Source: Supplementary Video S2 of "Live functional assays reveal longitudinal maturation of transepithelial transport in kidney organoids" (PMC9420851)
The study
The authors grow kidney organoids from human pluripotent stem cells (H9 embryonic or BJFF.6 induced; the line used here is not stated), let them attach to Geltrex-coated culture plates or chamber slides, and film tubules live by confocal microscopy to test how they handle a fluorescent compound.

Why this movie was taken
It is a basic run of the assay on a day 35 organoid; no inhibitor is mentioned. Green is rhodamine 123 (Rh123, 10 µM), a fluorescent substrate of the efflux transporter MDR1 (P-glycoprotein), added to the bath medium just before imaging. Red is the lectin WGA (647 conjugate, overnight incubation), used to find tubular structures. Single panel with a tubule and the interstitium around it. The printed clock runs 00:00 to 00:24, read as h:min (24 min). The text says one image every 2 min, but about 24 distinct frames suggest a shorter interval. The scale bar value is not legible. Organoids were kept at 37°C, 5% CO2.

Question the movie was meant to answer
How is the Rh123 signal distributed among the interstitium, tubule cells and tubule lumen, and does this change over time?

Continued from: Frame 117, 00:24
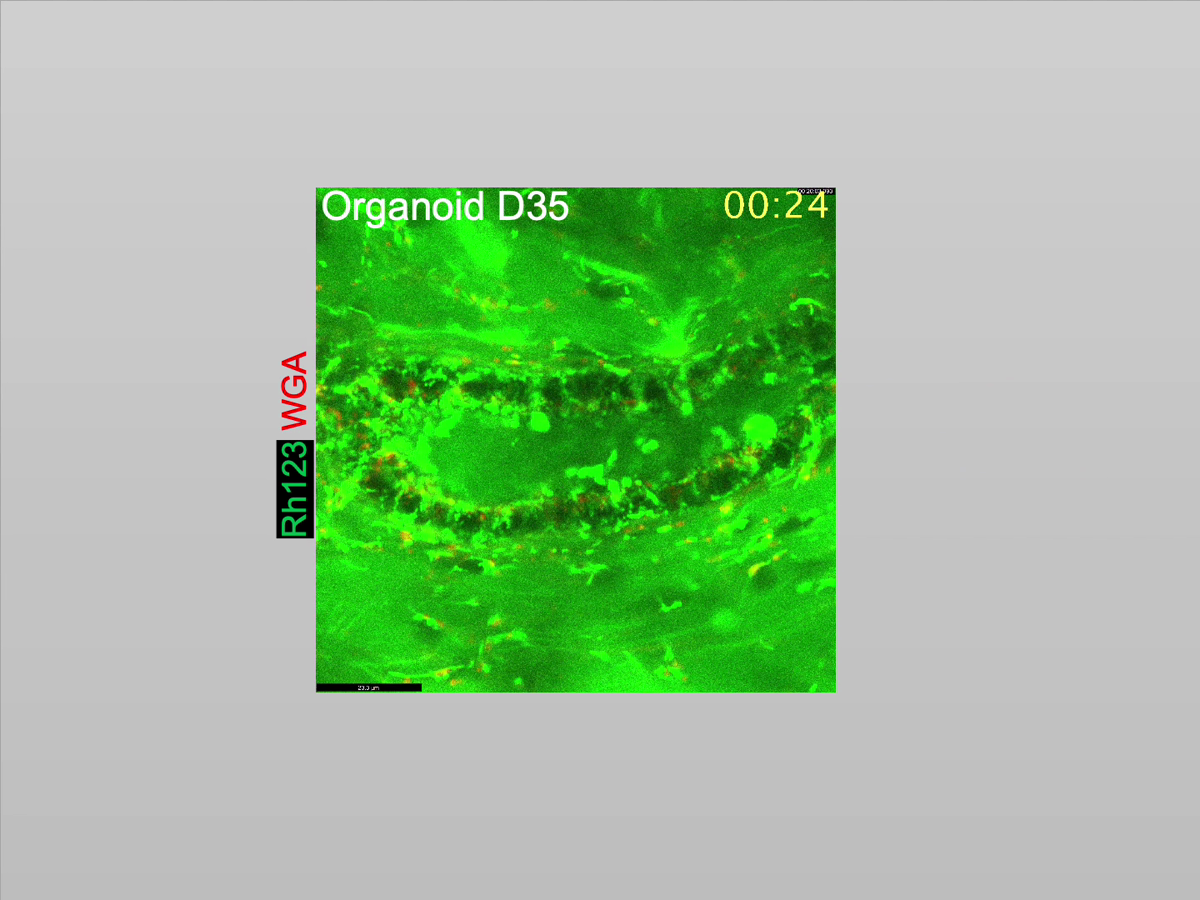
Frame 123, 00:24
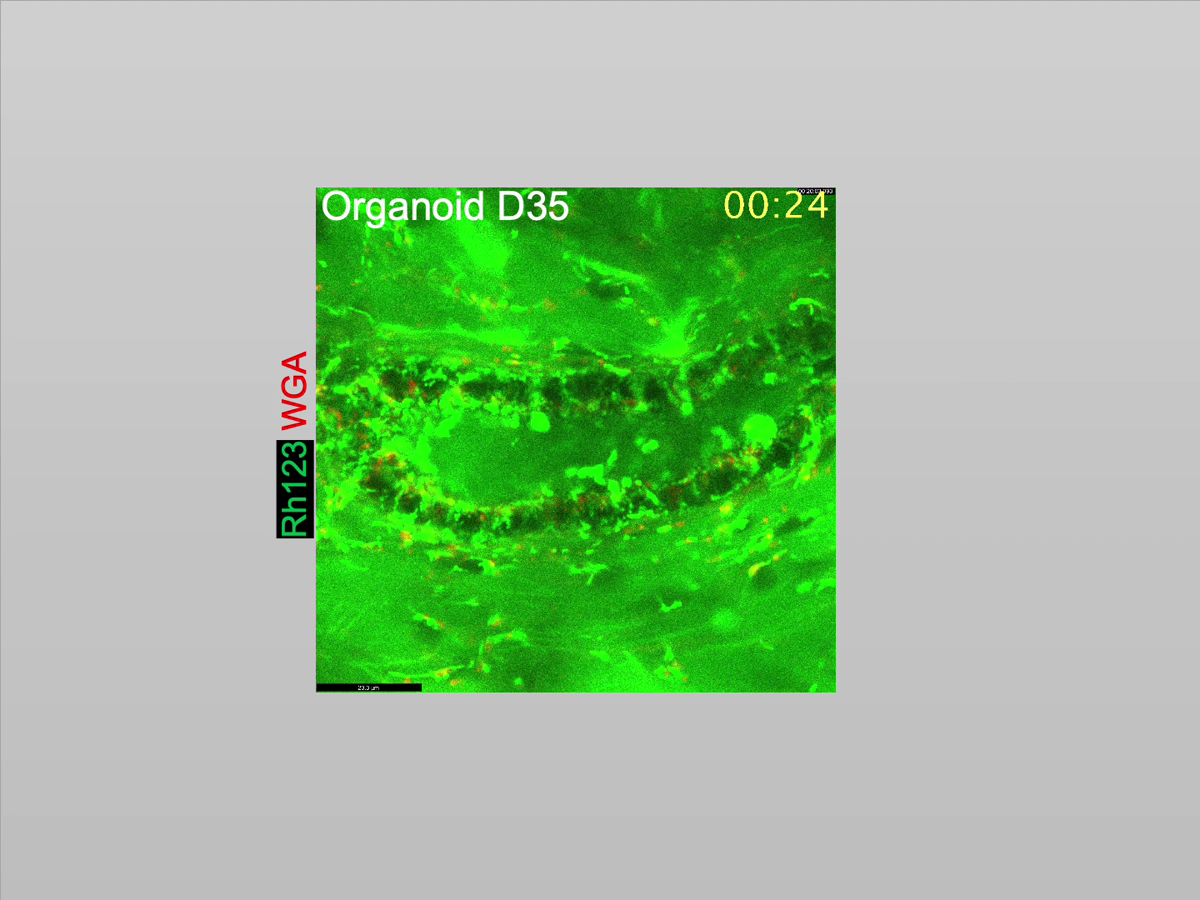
The tubule shows no further Rh123 movement here: the clock still reads 00:24, and every cell, luminal body and WGA punctum matches the previous view, so this is the same time point held on screen. The unchanged signal therefore does not mean that uptake or luminal filling has reached a plateau. Between 00:18 and 00:24 the lumen was still gaining dye at its earlier rate while the interstitium had nearly levelled off, so the recording ends before the lumen settles.

The final state remains strong storage in the tubule and stromal cells, probably in mitochondria, with luminal dye at about the level of the dimmer interstitium near the curved end and lower farther along. The cells' stores probably hold back some of the dye that MDR1 could otherwise export, but that remains a guess, because this recording does not block the transporter.

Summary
The tubule is a polarized epithelium that slows Rh123 passage from the interstitium into its lumen. At 00:00 the dye has already entered the stroma, while the tubule cells and lumen remain dark. WGA puncta line the apical side, and others are scattered through the stroma. By 00:02–00:04 tubule and stromal cells have concentrated Rh123 in thread-like structures, probably mitochondria drawing in the cation by their negative potential. These stores brighten and look coarser through the movie. The luminal fluid near the curved end rises almost linearly from the first minutes, outshines most presumed nuclei by 00:12, and reaches the level of the dimmer interstitium by 00:24 with no plateau. The interstitium rises quickly at first and then levels off. Rounded bodies in the lumen collect dye more strongly than the fluid. The sequence fits basal entry, intracellular storage and apical MDR1 efflux, but passive crossing or leakage between cells could also contribute. Slight focal drift, saturated stores and glow from the curved end limit late comparisons.

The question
Yes, the distribution changes. Rh123 is mainly interstitial at 00:00 and appears in discrete structures within tubule cells by 00:02–00:04. On the display scale the lumen near the curved end holds about a tenth of the interstitial signal at 00:00, 20% at 00:02, 40% at 00:08, 70% at 00:16 and 95% at 00:24. The brightest signal ends up in intracellular stores and luminal bodies; the lumen farther along stays dimmer, and the presumed nuclei stay darkest. These are display values for one tubule, not concentrations. The movie alone leaves the route unresolved. The same study's companion recordings help: with an MDR1 inhibitor the tubule cells still load dye strongly, yet two luminal spaces hold only about 40% and 20% of the interstitial signal at 00:22; with an OCT2 inhibitor the tubule cells scarcely form bright stores. Both support OCT2-aided entry and MDR1-aided exit, though each shows a single field of different tubules. OCT2 is known as the main basolateral cation entry step in proximal tubules (PMC8763702), and an MDR1 blocker also lowered Rh123 transport in an artificial tubule, where passive crossing was low (PMC10376999).

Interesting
First, the lumen fills at an almost constant rate while the interstitium levels off and the apparent gradient between them nearly closes. The fluid also ends about twice as bright as the presumed nuclei. A leak driven by that gradient should slow, so export from loaded cells is the better guess. My confidence is moderate, because the display may not be linear, dye binds to stroma, and glow from the curved end adds to the fluid there. Calibrated imaging with a nuclear marker and an impermeant tracer, with and without the MDR1 inhibitor in the same tubule, would test this.

Second, rounded luminal bodies are present from the start, brighten strongly and hardly move. They could be attached apical blebs, or trapped cells or debris that bind dye. The accumulation is clear; their identity is uncertain. Z-stacks with membrane, mitochondrial and viability dyes would distinguish these.

Third, dye-loaded structures become dense along the apical side at the curved end and partly overlap WGA. They could be apically placed mitochondria or endosomes and lysosomes storing dye; drift may exaggerate the thickening, so confidence is moderate. Mitochondrial and lysosomal markers, plus an uncoupler such as FCCP, would test both, while checking that ATP loss does not itself impair MDR1.

